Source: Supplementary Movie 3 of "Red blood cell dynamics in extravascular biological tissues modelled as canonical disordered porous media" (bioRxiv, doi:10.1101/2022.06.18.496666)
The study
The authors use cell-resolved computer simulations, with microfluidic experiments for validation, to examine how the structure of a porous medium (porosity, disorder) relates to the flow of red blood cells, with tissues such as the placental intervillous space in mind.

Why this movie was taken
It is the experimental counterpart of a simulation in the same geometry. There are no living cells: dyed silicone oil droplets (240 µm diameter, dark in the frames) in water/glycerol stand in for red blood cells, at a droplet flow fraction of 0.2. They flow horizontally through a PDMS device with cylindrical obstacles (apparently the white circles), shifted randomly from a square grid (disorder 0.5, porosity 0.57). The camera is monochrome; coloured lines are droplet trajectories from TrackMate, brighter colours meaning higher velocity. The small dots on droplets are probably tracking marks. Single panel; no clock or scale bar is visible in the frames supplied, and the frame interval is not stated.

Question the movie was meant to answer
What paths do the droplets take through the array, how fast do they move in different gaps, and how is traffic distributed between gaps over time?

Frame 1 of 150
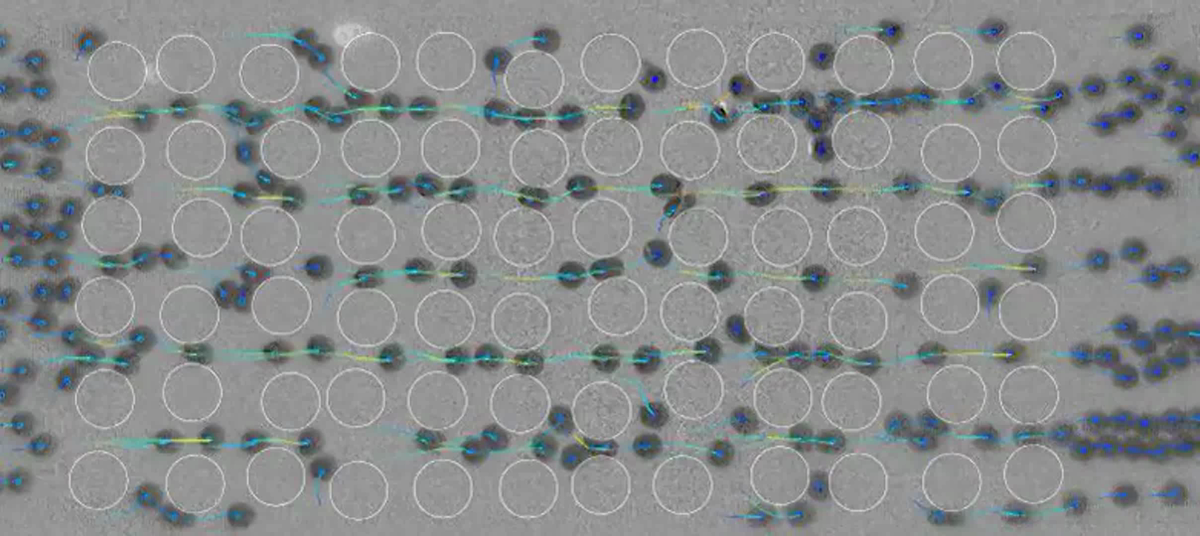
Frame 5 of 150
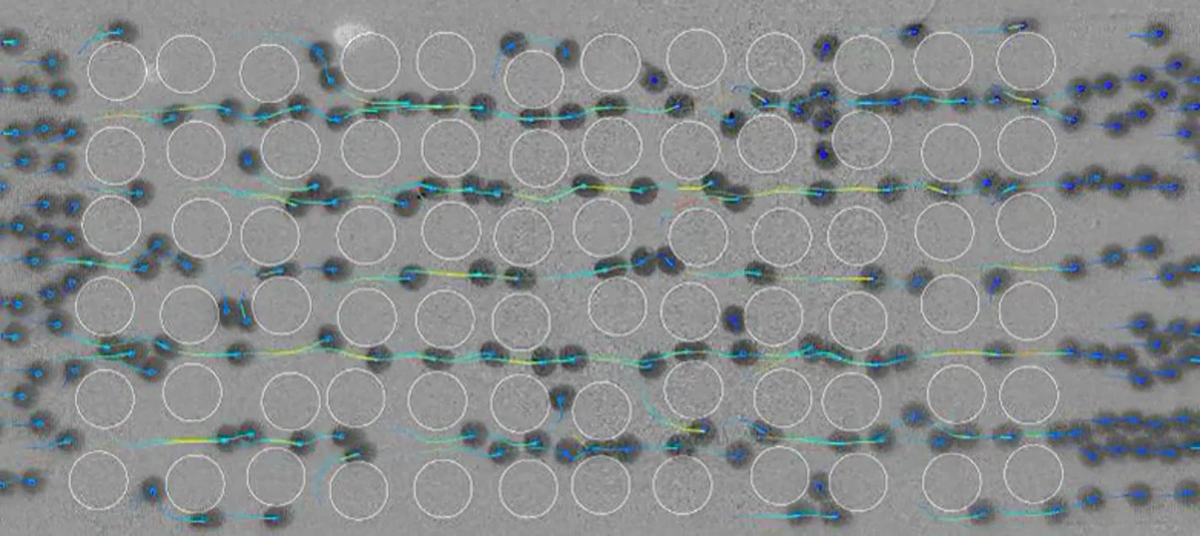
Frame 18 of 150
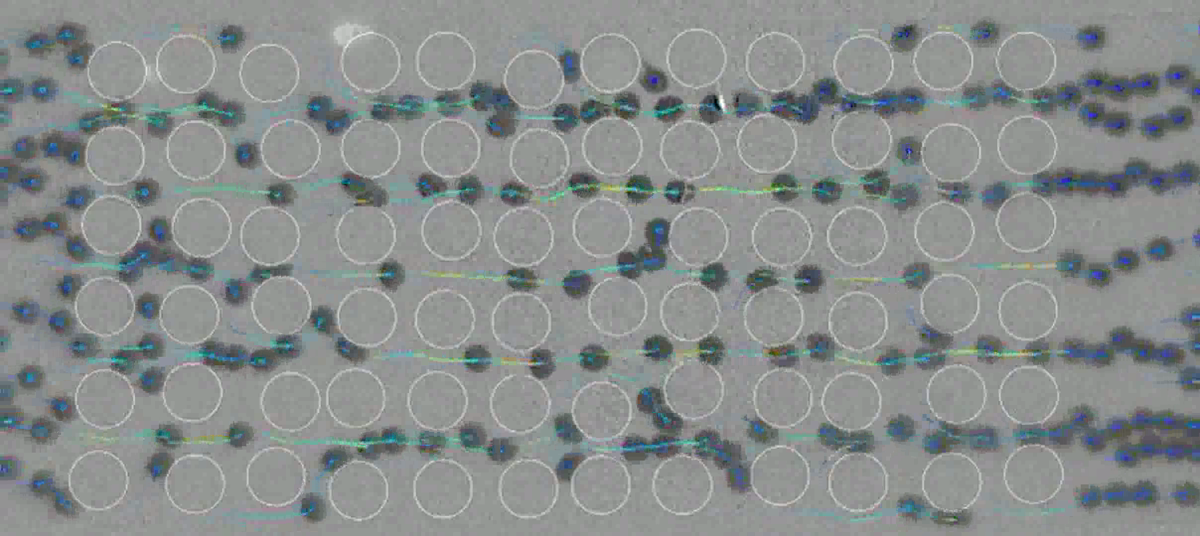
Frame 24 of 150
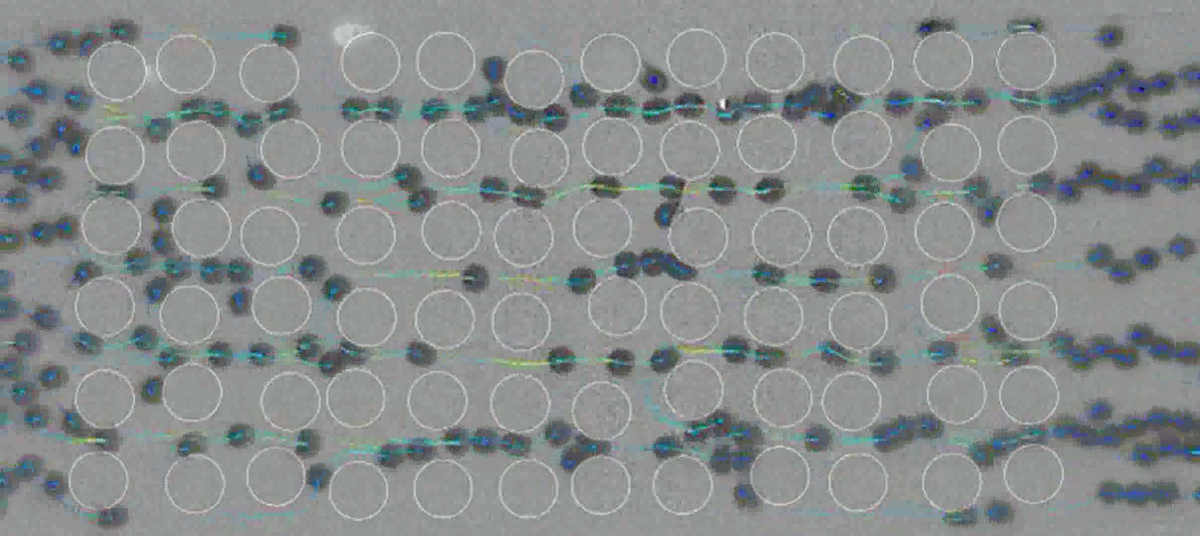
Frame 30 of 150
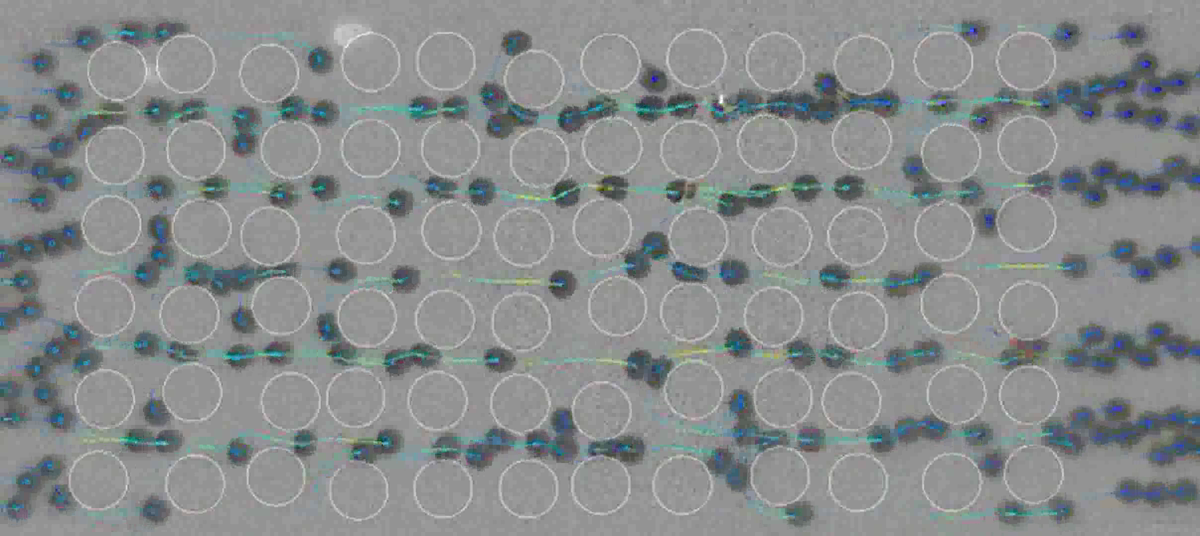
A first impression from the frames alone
A narrow entrance may meter lane two one deformed droplet at a time. Seen: the first-column gap into lane two looks narrower than the one into lane three and clearly narrower than a droplet. Droplets approach slowly, flatten inside it and carry short fast trails (frames 73-94, 111, 134), while others wait against the upstream faces. The lane just behind often holds only one or two droplets. Inference: interfacial tension resists entry, so the gap passes carrier liquid more readily than droplets. That would give a sparse but fast lane, a droplet analogue of plasma skimming. A fixed gap alone does not explain why lane two thinned late, so a change in arrivals or side feed is also needed.

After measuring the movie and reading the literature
Tight entrance passes droplets in line with flow
Twelve oil droplets squeezed one by one through an entrance less than half their width, about as many as that gap's calculated share of the flow would carry, so this movie gives no sign that the gap holds droplets back, although another equally tight sideways gap passed none.

The reader saw a narrow first-column gap admit deformed droplets singly into lane two, and inferred that interfacial tension lets carrier liquid through more readily than droplets.

The sighting is right. The gap is 11.7 px, half of lane three's and about 0.4 of a droplet. Each droplet noses in, flattens, stretches to 33-42 px and rounds up again. Twelve passed in 150 frames. Passage is slow: 6.0 frames for 45 px, against 2.9-4.2 elsewhere.

The inference needs carrier flow, which this movie does not show, and a change in tension, which was not made. As a substitute I calculated droplet-free flow in the fitted geometry. Entrance two should carry 0.075 of the flow and received 12 of 159 droplets, 0.075 (interval 0.040-0.128); the seven entrances agree together. A second throat of similar width received 12 of 150 where the model gives 0.088. Droplets in the gap moved no slower, relative to calculated flow, than in other lanes. Depth is assumed by scaling, and the prediction runs from 0.038 to 0.105. Exclusion of up to about 47% is still possible.

One measurement goes the other way. A sideways throat equally narrow passed 0 droplets where about 4 were expected, and wall channels with under 0.04 of the flow were often empty. So skimming does occur in this device, at low-flow side paths. I limit the claim of proportional entry to the entrances. Whether narrowness or low flow empties that throat cannot be told.

The entrance does not set the lane's traffic: crossings rise from 12 to 33 by x=700 through side entry. Occupancy falls late from 16.2 to 11.9. Entrances three and five pause at about the same time, but the count just upstream of entrance two does not fall, so the cause is open.

In the paper's simulation of this geometry, a single red cell fills the entrance in all 150 frames, as at three other sites. Droplets pass three of these four sites and do not pass the fourth. Fig. 2B marks the entrance as occluded and Fig. 2C draws droplet paths through it, so the contrast is in print although I found no comment on it. The authors discuss occlusion and attribute quantitative differences to surface tension versus membrane elasticity.

Squeezing through slits and a flow threshold for cell entry are known. Tracer velocimetry at each throat, at two surfactant levels, would decide.

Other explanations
1. Interfacial tension makes entrance 2 pass carrier more readily than droplets (first reader): about 0.12. For: strong deformation, slow passage, and 0 droplets in one equally narrow side throat. Against: 12 droplets where about 12 were predicted, 12 of 150 at a second narrow throat, and transit not slower than the flow model. The empty side throat carries only 0.026 of modelled flow, so low flow and narrowness cannot be separated there.

2. One-at-a-time headway regularises passage without lowering the mean; compatible with the best explanation, about 0.3. For: CV about 0.33 against 0.37-0.73. Against: 11 intervals, and a wall channel gives 0.37. No significance test was made.

3. The entrance sets lane two's traffic: about 0.1. Crossings rise from 12 at the entrance to 17 (x=240), 24 (x=330) and 33 (x=700); 9 were tracked down from lane one between columns two and three.

4. Late thinning from fewer arrivals: about 0.5. Entrance 2 has no emergence between frames 113 and 137, entrances 3 and 5 pause at 106-123 and 108-127. Against: the count just upstream of entrance 2 does not fall (3.0-4.3).

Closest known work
Nearest: PMC9560785, the published source (opened by keyword): same movie; preferential lanes, narrow throats occluded by simulated RBCs, throat haematocrit near feed. Left as new: the per-entrance droplet count against calculated flow, and the plugged-versus-open comparison at named throats. 
PMC10673488 (opened by keyword): droplet transit through one slit with a critical pressure and surface tension; same squeeze, but no parallel paths. 
PMC6941945 (opened by keyword): RBC partitioning in a network, with a flow threshold (0.19 of a bifurcation's flow) below which no cells enter; resembles the empty side throat here, not entrance 2. 
PMC5747476 (opened by keyword): cells raise resistance of narrow zebrafish vessels and even out flux; no added resistance was resolved here. 
PMC10767057 (RBC deformability and partitioning): seen only as a search result.

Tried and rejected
Per-track counting at x=110 gave 0 for lane two because the detector loses the flattened droplet; replaced by later crossings, kymograph and throat darkness. First flow solution lost volume (450 of 500); redone (499-500). A width-cubed law predicts 0.016 for lane two and fails. Extending proportionality to all throats was tried and rejected: low-flow side and wall paths carried 0 droplets. Blocking the gap in the model gives p about 0, but that follows trivially from droplets being seen in it and is not counted as support. Frame-difference peaks every 12 frames look like video compression.

